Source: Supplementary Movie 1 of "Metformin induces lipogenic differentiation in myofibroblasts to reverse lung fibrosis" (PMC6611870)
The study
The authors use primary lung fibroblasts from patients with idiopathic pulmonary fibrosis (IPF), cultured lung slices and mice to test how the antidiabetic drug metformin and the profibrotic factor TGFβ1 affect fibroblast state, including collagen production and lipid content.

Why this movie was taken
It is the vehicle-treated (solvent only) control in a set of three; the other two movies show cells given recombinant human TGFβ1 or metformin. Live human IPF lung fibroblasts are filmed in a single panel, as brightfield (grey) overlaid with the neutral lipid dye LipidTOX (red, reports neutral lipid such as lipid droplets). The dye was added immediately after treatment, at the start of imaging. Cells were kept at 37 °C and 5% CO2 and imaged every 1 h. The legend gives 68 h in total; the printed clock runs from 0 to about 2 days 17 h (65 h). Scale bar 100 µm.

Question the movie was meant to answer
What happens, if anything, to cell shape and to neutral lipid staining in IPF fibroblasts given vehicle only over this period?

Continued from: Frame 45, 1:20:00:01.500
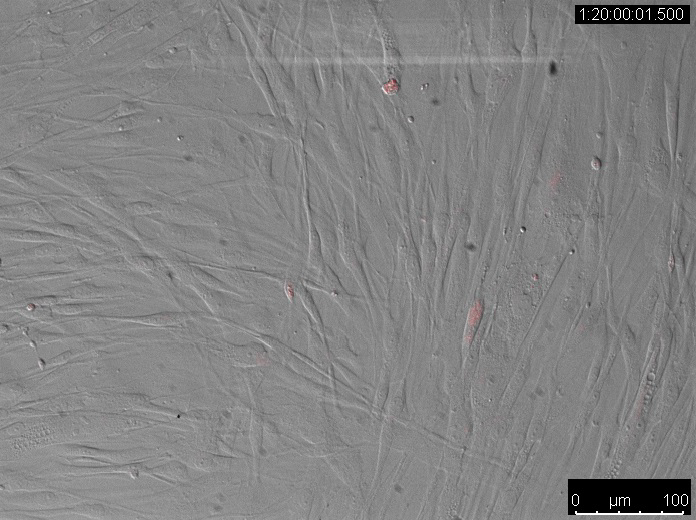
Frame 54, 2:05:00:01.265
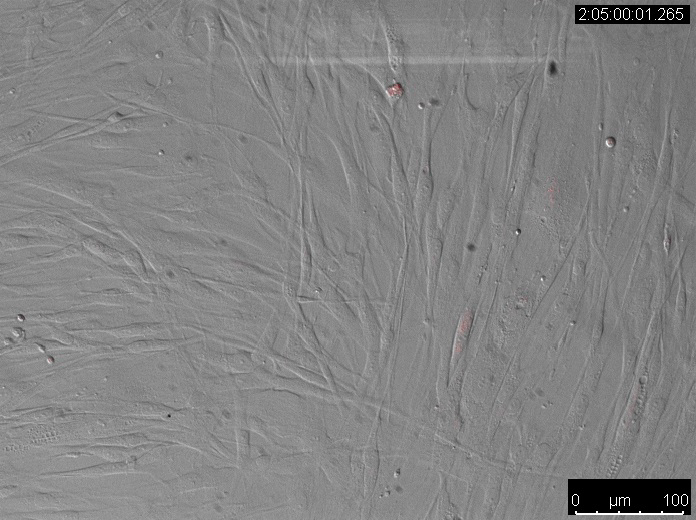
At 53 h the fibroblasts are still dividing and crawling within their streams, and vehicle has still produced no population-wide neutral lipid gain. At lower left, a flat cell thickens at 48 h into a body with pointed ends, with an unstained stripe across its middle and LipidTOX on either side, like chromosomes at a metaphase plate. At 49 h two stained cells lie end to end in its place, and they draw apart by 50–51 h, so this is very probably a division. At the left edge, another cell is a sphere about 25 µm across at 47 h and has flattened by 48 h, leaving a new spread cell beside the spot; it could be mitotic, but a second daughter is not clear. The small round bodies now clustered there are probably debris, as similar ones preceded the rounding.

Near the convergence, a compact stained cell part loses its LipidTOX gradually while the thin, straight process beside it persists. In the central stream, a slender spindle seems to advance between its neighbours. The bright sharp-edged spindle creeps along its axis, narrowing and dimming, so compaction alone does not set its intensity. The upper-centre tip stays stained, and the lower-right spindle keeps its clear vesicles.

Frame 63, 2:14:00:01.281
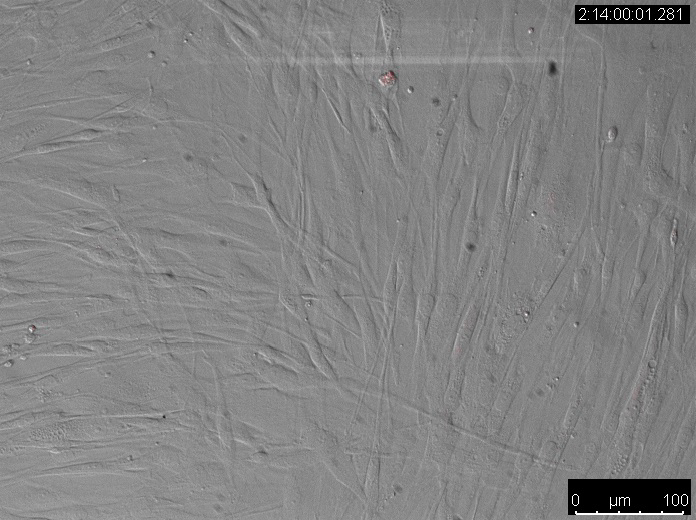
The fibroblasts keep flattening and realigning within a dense sheet, and at 62 h vehicle has still produced no population-wide neutral lipid gain; visible LipidTOX is now confined to very few cells. The formerly bright, sharp-edged spindle loses most of its stain over the interval, mainly after about 56 h, as its outline merges with its neighbours. Spreading probably dilutes its contents, but dye loss or lipid use could also contribute.

The upper-centre granular tip has gathered slightly and crept about 10–15 µm toward its vacuolated end, to which only a narrow neck now joins it. It is far dimmer than on the first day but loses only about a fifth of its remaining LipidTOX here while other cells lose most of theirs. This is probably a locally concentrated lipid or dye-retaining compartment, though retention in a damaged cell part is possible. The lower-right spindle also keeps its clear vesicles and traces of stain.

Between the left and vertical streams, a diagonal spindle becomes distinct by 58–59 h and remains, suggesting contact guidance still allows cells to bridge the two alignments. No clear division is seen.

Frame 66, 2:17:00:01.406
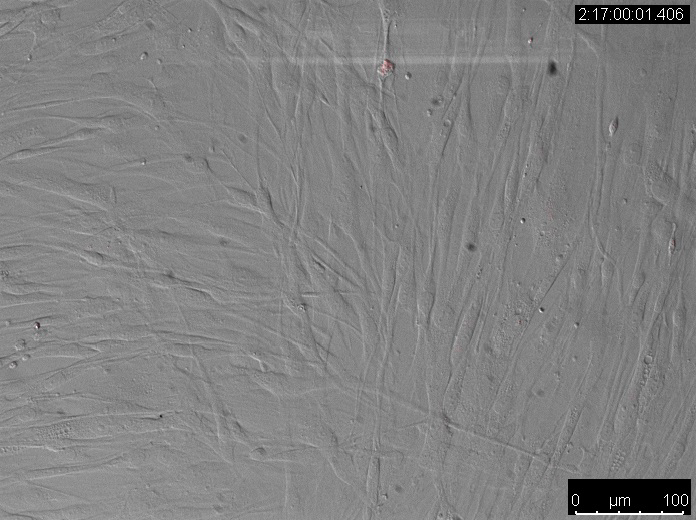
The fibroblasts end the movie as a dense, aligned sheet that is still moving but has not gained neutral lipid as a population. In the left stream, a thin process or cell edge crosses the stream by 63 h and persists to 65 h, showing that contact guidance still lets cells bridge their neighbours.

At the right, a small oval body about 15 µm long, on a thin stalk beside a straight cell, narrows into a pointed shape and separates from the stalk by 65 h. It is small for a whole fibroblast, so it is probably a retracted cell part or a shrunken cell. Its faint specks of LipidTOX were already present at 62 h, so they do not mark new storage. The upper-centre granular tip creeps another 10 µm or so toward its vacuolated end and stays stained, while the lower-right spindle keeps its clear vesicles as its last traces of stain fade.

Over 65 h, vehicle alone thus produced reversible shape changes, several very probable divisions and no lipid-storing shift. The overall fading cannot be read as lipid loss, because dye loss and bleaching remain possible.

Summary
IPF fibroblasts crawl by extending and retracting processes, use neighbours as tracks and can store neutral lipid in droplets. In vehicle, they began as a mix of aligned spindles and a few broad, granular cells with perinuclear LipidTOX. The stain rose by roughly 60% over the first 2 h, probably dye loading, held level to about 6–7 h, then fell steadily: to half by about 13 h, about a tenth by 24 h and under 5% by 35 h. Cells reversibly contracted, elongated and repolarised: the polygonal cell drew out a taper by 5 h and lost it by 26 h. The right-of-centre granular cell developed distinct puncta between 4 and 12 h, holding its stain to about 10 h as others dimmed. Cells also kept dividing: thick or rounded cells gave way to pairs at about 6, 24, 26, 36, 38 and 49 h, and two of them showed a stain-free band like a metaphase plate beforehand. By 35 h much of the open space at the left had been covered; by 65 h a dense, aligned and still-moving sheet remained, with stain mainly in the upper-centre granular tip.

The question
Individual cells changed shape continually and some rounded briefly to divide, but the population stayed elongated and became a more continuous, aligned sheet; no general switch to rounded or lipid-laden cells appeared. LipidTOX rose at first, then fell in nearly all cells. Frames at 0, 5, 10, 35 and 65 h show this course. The movie answers the shape and staining question clearly, but the lipid question only partly. Because dye was added once, bleaching, dye loss or dilution by growth could cause the fading, so lipid loss cannot be inferred. Stain also fades in the TGFβ1 movie, from its first frame, so fading is not special to vehicle. In the metformin movie the haze fades too, but bright puncta return after about 38 h, in cells that shrink and become granular. Dye added once could therefore still reveal late puncta there; vehicle cells show no such return. Display settings may differ between the movies, so levels should not be compared directly.

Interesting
Grains and clear vesicles remain visible in several fibroblasts at 35 and 65 h with little LipidTOX. They could be swollen lysosomes or endosomes, perhaps linked to stress or senescence, or dye-depleted droplets. I am confident they exist, but not of their identity. Adding fresh LipidTOX at the end, with LysoTracker, perilipin and senescence staining, would separate these.

The upper-centre granular tip also fades, but by about 4% an hour when other cells lose roughly 10%, so it holds much of the visible stain at 65 h. It may hold concentrated lipid, or be damaged material that retains dye. The slower loss is clear; the cause is uncertain. A viability dye, perilipin staining and electron microscopy would help.

Two fibroblast streams meet persistently near the centre, and some cells bridge them. Contact guidance, perhaps reinforced by deposited matrix, could maintain this pattern. I am fairly confident of the pattern, but matrix is a guess. Orientation tracking, collagen imaging and reseeding on decellularised matrix would test it.

